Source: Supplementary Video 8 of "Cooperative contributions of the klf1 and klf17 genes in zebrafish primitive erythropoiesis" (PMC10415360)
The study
The authors use CRISPR-Cas9 to make zebrafish lacking the transcription factors klf1, klf17 or both. Both genes are expressed where the first (primitive) red blood cells form, and the authors examine primitive blood development in these fish.

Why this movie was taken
It shows blood circulation on the yolk of a living klf1-klf17 double mutant embryo at 28 h after fertilisation; Supplementary Video 7 is the wild-type counterpart. The embryo carries the gata1:mRFP transgene, which labels erythroid cells red; the paper notes that it also labels some neurons in the neural tube. Embryos were anaesthetised, mounted in methylcellulose and imaged on a fluorescence stereomicroscope. Single panel, red channel only. The matching still figure is a ventral view with anterior at the top; the movie looks the same, but its orientation is not stated. 69 frames; frame interval and scale are not given, and no clock or scale bar is visible.

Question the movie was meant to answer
In an embryo lacking both genes, are red-labelled cells present on the yolk at this stage, how many, where, and do they move?

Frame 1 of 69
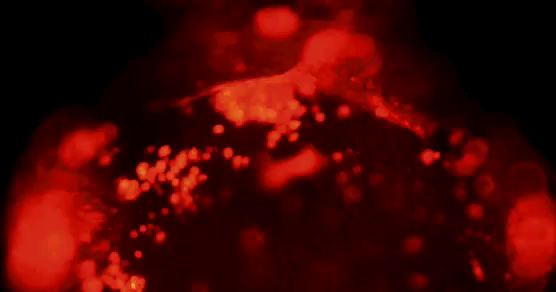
In this 28 h zebrafish embryo, primitive red cells have formed without klf1 and klf17, and dozens lie on the yolk. In normal embryos these cells arise from the intermediate cell mass in the trunk, switch on gata1, and enter circulation at about 24-26 h. The heart then draws them back across the yolk through the developing common cardinal veins, which at this age are broad, poorly bounded channels. Klf1 and related factors generally drive later erythroid steps, including globin and membrane-skeleton gene expression, so the double mutant tests whether cells lacking both can still be made, released and carried.

The gata1:mRFP signal shows that these cells reached the stage of gata1 promoter activity, but says nothing about haemoglobin or full maturation. They are round and unevenly spread: one packed mass lies at the front of the yolk, probably near the heart's inflow, a looser group lies along one flank, and fewer lie on the other. The large hazy bodies cannot be counted as erythroid cells; they may be out-of-focus tissue, labelled neurons or autofluorescence. The clusters could be pooled, stationary cells or a snapshot of cells in transit, which only later frames can decide. Whether the number is reduced needs the wild-type movie.

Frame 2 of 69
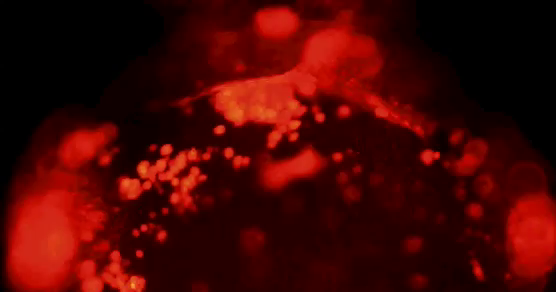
The flank group of gata1:mRFP cells shifts slightly toward the midline and front of the yolk, by a fraction of a cell diameter, and keeps its arrangement. Cells at its outer side move most and those nearer the midline barely move. The packed anterior mass, the cells on the opposite flank and the hazy bodies beside the embryo stay in place, so this is local motion rather than drift of the whole embryo.

No cell visibly travels past its neighbours or joins the anterior mass. The shared step could be the start of slow flow toward the heart, since blood in the common cardinal vein normally runs that way. It could equally be a heartbeat or yolk contraction tugging on the surface that carries these cells. If they spring back, a tug is more likely; if they keep advancing, flow is. One interval cannot separate these, and without a known frame interval it gives no speed.

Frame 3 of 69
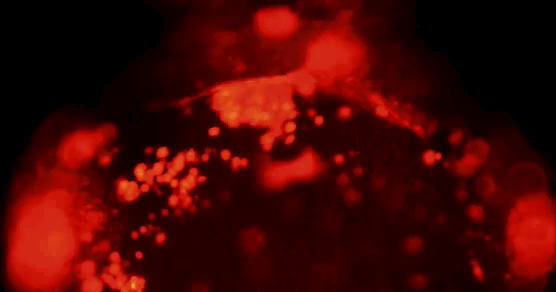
The heart is probably beating, and its pull moves the cells on the yolk. The gata1:mRFP-filled body in front of the packed mass, joined to it by a narrow neck, changes from a broad two-lobed shape to a compact, rounded one. That fits a blood-filled heart tube changing phase, with the neck as its inflow tract and the packed mass as cells pooled at the venous entrance. So this hazy body is probably labelled blood inside the heart, although the blur hides individual cells.

The flank cells now step back outward and slightly rearward, keeping their arrangement. The free edge of the packed mass shifts with them, while cells across the midline move slightly the opposite way. This return weakens the steady-flow idea in the last note and favours a heartbeat tug with elastic recoil. No cell visibly passes its neighbours or enters the neck, so pumping motion is supported here, but net circulation is not yet shown.

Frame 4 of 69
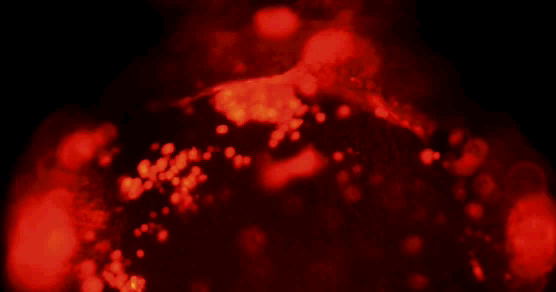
The heart has entered the opposite phase of its beat, and the cells on the yolk are drawn toward it again. The gata1:mRFP-filled heart body loses its compact outline and spreads into a bright lobe next to the neck and a dimmer one beside it, much as before frame 3. The flank cells advance about half a cell diameter toward the midline and front, and cells on the opposite side edge forward and slightly inward, so both sides converge on the presumed inflow. This pairing of forward steps with the spread heart and backward steps with the compact heart supports a beat-driven tug, perhaps suction or wall pull during filling.

The lone cell beside the packed mass moves farthest, nearly its own diameter, and the trailing cells at the mass's edge swing toward the neck and rearrange slightly. Those cells are probably loosely held rather than fixed, but none visibly enters the neck, so net flow remains unproven.

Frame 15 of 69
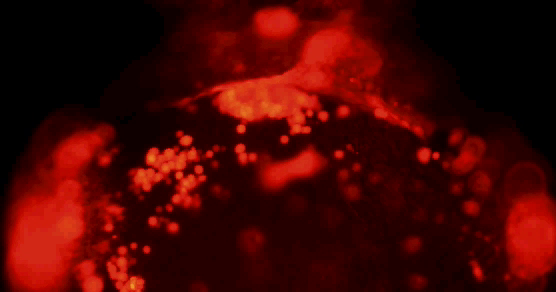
The flank cells are now being carried slowly toward the heart, in small beat-driven steps that do not fully reverse. The outer gata1:mRFP cells have gained one to two cell diameters toward the midline and front since frame 4, and even when the heart relaxes its pull they fall back only part of the way. Elastic tugging alone, which I favoured at frame 3, therefore no longer explains them; weak pulsatile venous flow on top of the tug does.

The cells do not move together. The medial subgroup's core stays put, so the outer cells close up on it, while the lone cell slides nearly two of its own diameters along the packed mass. Outer cells probably lie in the moving channel while medial ones are slowed or lodged. At the rear, two cells leave the front of the rearmost cluster. Most cells on the opposite flank creep forward by only a fraction of a diameter.

Near the inflow, the hindmost cell trailing the packed mass has advanced one to two diameters, and a rounded clump has moved from the mass's front into the neck. Delivery toward the heart is therefore under way, though the clump has not yet merged with the heart body.

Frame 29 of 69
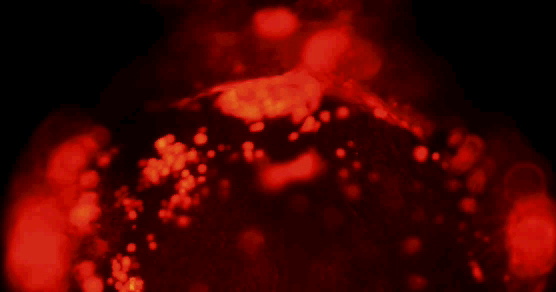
Blood is now passing from the pool into the heart, as one-way transport continues over many beats. Between frames 15 and 22 the rounded clump in the neck merges with the heart body, and a brighter gata1:mRFP cell or clump from the packed mass has since moved up to the mouth of the neck.

On the busy flank the leading cells advance a further one and a half to two diameters. A small cluster farther out gains about two and emerges from the lateral haze, and blurred cells within the haze move about as far or slightly farther, so carriage along the lateral part of the common cardinal channel is probably brisk. The medial subgroup's core again hardly moves. A pair of cells behind the group turns as its outer member gains on the inner one, direct evidence that the cells move independently. Stretching of the yolk surface could still add to this.

The core of the rearmost cluster stays put. Cells on the opposite flank creep toward the heart by up to about one diameter, so flow is patchy and uneven rather than confined to one side.

The lone cell is now almost against the packed mass, and its trailing cells have drawn closer to the inflow.

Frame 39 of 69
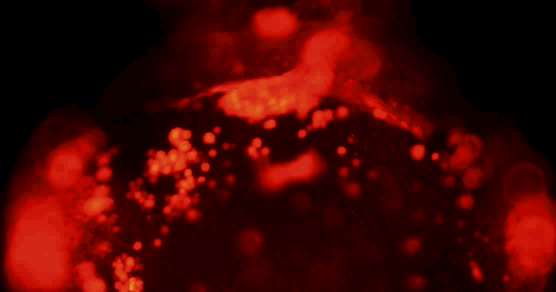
Venous return on this flank is still slow, one-way and split into channels. Allowing for the beat, the leading gata1:mRFP cells have gained about one and a half to two diameters toward the heart and the small outer cluster about one and a half, while the medial core is unmoved. The pair behind them has now fully turned: the cell that lagged on the outer side has passed its partner and leads it. A small cell at the front likewise draws away from its larger neighbour. Such overtaking is hard to get from stretching of the yolk surface, so individual cells are probably carried in plasma while the medial ones are lodged or sit in near-still fluid. Cells on the opposite flank creep forward by up to about half a diameter.

The neck between packed mass and heart is broadly open, and the bright cell or clump that left the mass's tip now lies within it, having climbed a little with each beat. Pool and heart therefore share a lumen, and the heart is drawing cells from the pool. The lone cell slides along the mass's rear edge rather than merging with it.

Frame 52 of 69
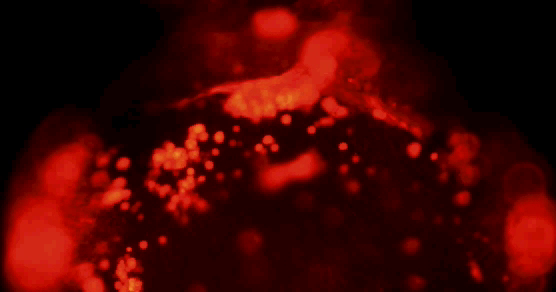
Slow venous return on this flank continues, and it is being resupplied from the side. Near the forward extreme of the beat, and allowing for that swing, the leading gata1:mRFP cells lie about two diameters closer to the heart. The small outer cluster gains about one and closes up on the stationary medial core. Behind it, further cells emerge from the lateral haze, gaining about two diameters, so the lateral channel is probably carrying a sparse stream rather than one isolated group.

The leader of the former pair has run ahead to the rear of the medial cells while its partner moved far less, further support for carriage in plasma. A small cell slides up the outer side of the rear cluster and now stands clear in front of it, so it is passing the fixed cells rather than detaching from them.

The bright clump in the neck has climbed to the heart body and is merging with it, so the pool is feeding the heart. The packed mass slides about half a diameter toward the inflow, the lone cell moves on along its edge, and the trailing cells have regrouped. The opposite flank also creeps forward, by about half a diameter.

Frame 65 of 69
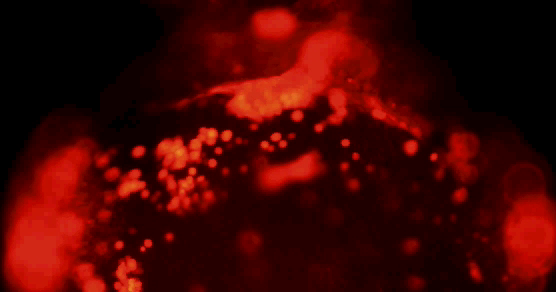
The heart now takes in blood and passes it on. The bright clump from the neck fuses with the heart body by about frame 56, and at frames 58-60 the usually dim far lobe fills with gata1:mRFP signal, then dims again. That is probably a bolus pushed from the first chamber into the next and cleared within about one beat, although the blur hides individual cells.

Sparse venous return continues on this flank, supplied from the rear as well as the side. Compared at similar beat positions, the lateral cells have gained about two diameters toward the midline and heart, and another blurred cell has become distinct from the haze behind them. The cells trailing the medial subgroup have closed up against it while its core stays fixed, so that region is probably a slow zone where cells accumulate. The small cell that passed the rear cluster has gained about two diameters and nearly caught its larger neighbour, and another cell has moved in from the outer side; the cluster itself stays put.

At the front, the leading cells now shift mainly toward the midline, while the lone cell gains more than its own diameter along the packed mass. The trailing cells by the inflow have regrouped into a short column. Cells on the opposite flank advance by about half to one diameter.

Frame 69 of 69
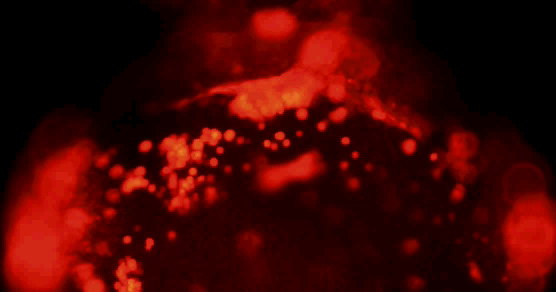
About one more beat passes, and the largest step in the flank cells is the heart's pull, laid over the same slow transport. The gata1:mRFP cells fall back as the heart body becomes compact, then advance as it opens into a rounded bright lobe and a larger dim one, probably blood shifting along the heart tube. Allowing for this swing, the leading cells, the lateral cells and the lone cell each gain about half a diameter, while the medial core gains nothing.

The cell that came in beside the rear cluster advances about one diameter while its neighbours move less and the cluster stays fixed, so plasma still carries individual cells there. By the inflow, the short column separates into a front cell or clump against the neck and a rear group, showing loosely held cells; this front member has not yet entered the heart.

Over the movie, then, double-mutant erythroid cells are present, mobile and reach the heart, but some stall and return is slow and much sparser on one flank. Slow stepping alone is not evidence of lost klf1 and klf17 function, because cells in the wild-type counterpart also advance by small beat-driven steps; its yolk differs chiefly in carrying far more cells on both flanks.

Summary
In this embryo, double-mutant primitive erythroid cells reach the yolk and are carried slowly into a beating heart by weak, pulsatile venous return. In frames 1-4, the gata1:mRFP-filled heart body changes shape with the beat and flank cells rock with it, with an apparent period of about 3.4 frames. Net advance shows by frame 15. On the busier flank the kymograph shows three groups crossing one line in turn (about frames 1-20, 18-43 and 45-69), each stepping forward, so supply continues from the side. The lone cell slides about eight of its own diameters along the packed mass, roughly 0.4 per apparent beat.

The pool feeds the heart. A clump in the neck merges with the heart body by about frame 22, and a second bright cell or clump climbs from the mass's tip through the neck to merge by about frame 56. At frames 58-60 the far heart lobe fills and clears, probably a bolus entering the next chamber. The opposite flank also creeps forward, many cells by one to three diameters in all. Several cells of the medial core can each be followed and stay fixed, as does the core of the rear cluster, while other cells pass it. An out-of-focus labelled body at the front of the busy flank slides outward and rearward, perhaps blood descending from a head vein into the common cardinal channel.

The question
The movie answers this partly. Presence and movement are clear: dozens of labelled cells are resolvable in frame 1, with an uncountable number in the packed mass. They lie mainly in that mass at the heart inflow and along one flank, with fewer on the other and a fixed cluster at the rear. Total number is not answered, because of blur, crowding and hidden depth. The wild-type counterpart shows a far fuller yolk: about twice as many distinct labelled spots in the same area, an undercount where cells are packed, and about three times the area of bright signal. Cells there advance in similar small steps with a similar beat period per frame, assuming equal frame intervals. The visible difference is therefore mainly too few cells, not a clear loss of flow on the busy flank, but this compares one embryo of each kind. In klf17 single mutants, the number of labelled cells on the yolk was comparable to wild type at 23 h (PMC6763433), so loss of klf1, or of both genes together, probably matters here. True speed needs the frame interval, and the signal does not report haemoglobin or maturity.

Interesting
1. Return is asymmetric: one flank carries many cells and the other few, and the sparse flank moves more slowly. In the wild-type movie both flanks are well filled and moving toward the heart. Too few cells, a poorly opened channel on one side or a tilted mount could explain this. The asymmetry is clear here, its cause unknown. Image several mutants and siblings with an endothelial reporter from both sides.

2. Neighbours move differently. On the opposite flank a larger cell leaves a nearly still small one (frames 1-69), while the medial core and rear cluster stay fixed as others pass. Some cells may adhere to vessel or yolk, or sit in stagnant fluid. I am confident of the difference, not the cause. Track cells alongside injected tracer beads, and transplant mutant cells into wild-type hosts.

3. Labelled cells differ about twofold in apparent diameter. This could reflect uneven division or maturation, fragments, other gata1-positive cells, or merely focus and brightness. Confidence is low. Measure sorted or confocal-imaged cells with membrane and nuclear labels, comparing mutants with siblings.

